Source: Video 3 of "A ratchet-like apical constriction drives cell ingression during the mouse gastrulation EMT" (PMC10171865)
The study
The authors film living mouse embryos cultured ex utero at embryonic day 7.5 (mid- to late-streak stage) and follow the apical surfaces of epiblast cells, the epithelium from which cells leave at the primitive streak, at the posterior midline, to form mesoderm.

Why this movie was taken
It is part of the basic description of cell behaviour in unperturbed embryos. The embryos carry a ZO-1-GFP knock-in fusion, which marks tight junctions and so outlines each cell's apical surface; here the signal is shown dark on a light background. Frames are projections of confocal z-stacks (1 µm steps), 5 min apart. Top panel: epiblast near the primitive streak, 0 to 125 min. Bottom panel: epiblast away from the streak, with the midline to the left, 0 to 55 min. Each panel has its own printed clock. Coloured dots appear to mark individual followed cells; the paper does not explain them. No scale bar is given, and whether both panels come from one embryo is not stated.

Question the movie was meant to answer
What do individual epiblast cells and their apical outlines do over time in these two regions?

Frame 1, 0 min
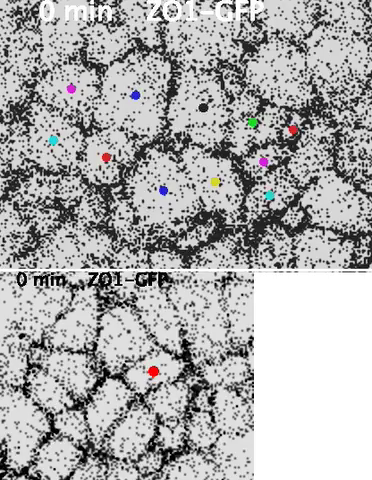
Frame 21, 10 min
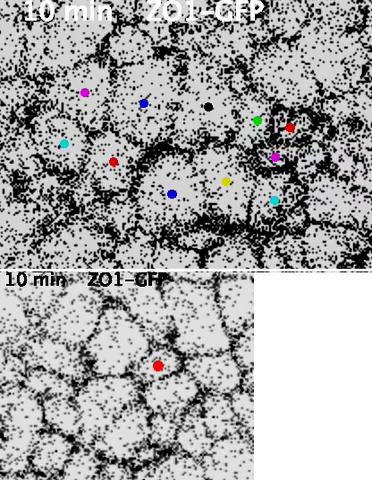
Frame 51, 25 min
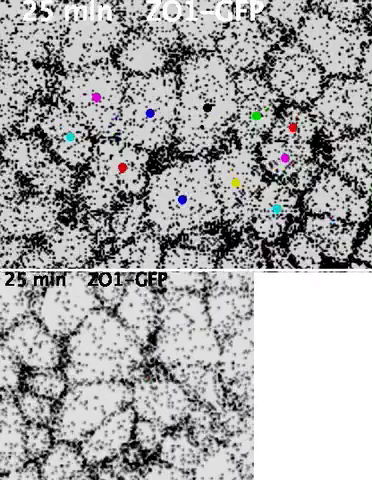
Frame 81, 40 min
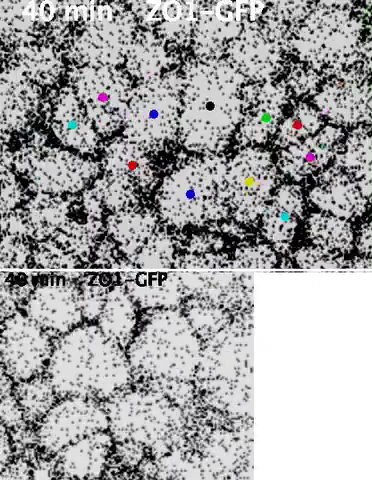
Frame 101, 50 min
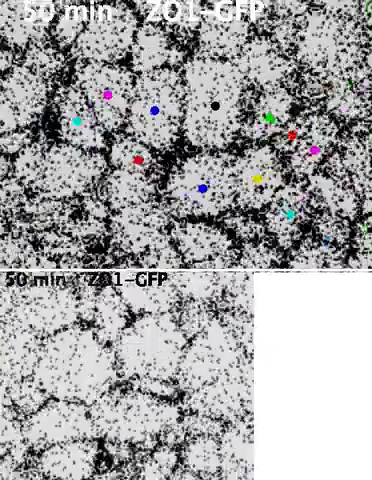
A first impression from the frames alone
The pair turns about half a revolution around each other, then stops as one cell closes. The line joining the two markers turns in one consistent sense from the start, fastest around 45 to 60 min, and totals about half a turn. It stays nearly fixed from about 85 min, when the partner is in its final uninterrupted shrinkage. The notes describe sliding past, not a sustained one-way rotation. Inference: a vortex-like rearrangement or a chain of junction exchanges could let the two swap positions. The coincidence between the end of turning and committed constriction suggests that a closing apex becomes mechanically pinned. This is one pair, so the timing may be chance.

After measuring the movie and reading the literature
Two neighbouring epiblast cells trade places before one closes
In one mouse embryo film, one pair of touching cells near the primitive streak makes half a turn and trades places; the turn is about nine-tenths done when one of them starts to close for good, so the film gives no sign that closing is what stops the turning.

Epiblast cells near the mouse primitive streak change neighbours as they flow to the midline and leave the sheet. The first reader noted one small pair, marked red and magenta, that turns and then stops as magenta closes.

What speaks against the strong reading comes first. This is one pair. The border between the two cells is no clearer than noise inside a cell at 25, 30 and 50 min. Using only clear-border frames at 40 and 60 min, the displacements favour the given identities by a small margin. No second half turn was found: 0 of 88 close pairs in Video 2 and 0 of 15 in Video 7, with maxima of 103 and 82 degrees. Most Video 2 tracks are too short to exclude it.

The turn itself is there. The marker line rotates 190 degrees counter-clockwise, all 17 steps to 85 min in one sense. An image search for the dark border, blind to the marker axis though centred between the markers, turns the same way from 35 to 90 min. Nearby markers do not turn with it: about 1 degree for the three nearest over 0-85 min. It is the largest of 16 usable close marker pairs; the next turns 75 degrees.

Seen in marker distances and outlines, the pair trades places. Red moves in beside the yellow and cyan cells while magenta moves away from both and up towards green. I infer a chain of junction exchanges, which the dithered video cannot resolve.

The link to closure is not supported. Magenta's final shrinkage starts at 74 +/- 3 min. By 70-75 min, 171-172 of 190 degrees are done, and 21 more follow while it shrinks. The quiet period after 85 min is not special, because the 16 pairs then turn by a median of 9 degrees. In Video 2 turning in the last 30 min before closure is like that earlier (13.0 against 11.7 degrees). The strongest rotators there do slow down, but such a fall is expected from choosing high values and its control is small. In Video 7 the largest rotator turns mainly in its last 30 min. With 44% of streak cells leaving each hour, a coincidence with some closure is likely.

The source paper prints this field in Fig 1-S1C as rearrangement, so the swap is visible there; the angle and timing are not given. Zebrafish hair-cell siblings show a similar curve. Cause and mechanism remain untested here. I score this as a real, ordinary rearrangement, with a small chance of an active inversion.

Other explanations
1. A closing apex pins the pair. For: the last turning ends at about 85 min, during shrinkage; and in Video 2 the strongest quarter of rotators fall from 33 to 15 deg in the last 30 min, though a quarter picked for high values falls by chance and the control has only 11 pairs (18 to 17). Against: the fast turning ends by 70 min, before the 74 +/- 3 min onset; 21 deg follow onset; Video 2 last 30 min before a cell of the pair closes, median 13.0 deg (116 windows) vs 11.7 earlier (101), p=0.61, and 60 matched pairs 11.7 before vs 12.5, p=0.72; windows share cells, so p values are rough; Video 7's largest rotator turns mostly in its last 30 min. About 7%.
2. Active inversion as in zebrafish hair-cell siblings. For: sigmoid curve, about 180 deg, partners closest during the turn. Against: one pair, kinship unknown, no repeat. About 8%.
3. Authors' dots exchanged or lost at 25-55 min. For: weak borders, and 40-to-60 min displacements barely favour kept identities. Against: the blind border search turns the same way through 35-60 min. About 12%.
4. Local vortex. Against: the nearest markers rotate about 1 deg over 0-85 min. About 3%.

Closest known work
Nearest: PMC10171865 (source, passages and figures read): the same swap, shown as 'epiblast cell rearrangement'. Left as new: the angle curve, its timing against shrinkage, and how rare it is. PMC10259515 (passages read): zebrafish sibling hair cells invert by up to 180 deg in three phases, cells closest in the middle phase; similar curve, but known siblings in a sensory organ and no ingression. PMC4029171 (passages read): chick epiblast intercalation plus individual ingression; no pair rotation in the passages. PMC5997448 (Drosophila chiral cell sliding) and PMC3704669 (mouse gastrula live tracking): search openings only, not opened.

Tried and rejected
Whole-tissue rotation (after dropping the black marker, whose track jumped to the magenta cell from about 95 min and spoiled late values). Jitter. Closure as the brake. Identity exchange: not fully rejected; step test depends on the authors' dots, blind border search supports the turn over 35-90 min but fails at 0, 5, 25, 30 and after 95 min. Watershed neighbour lists too noisy to date junction exchanges. Could not be run: kinship of the pair, forces, and the same test on many closing cells with outlines.

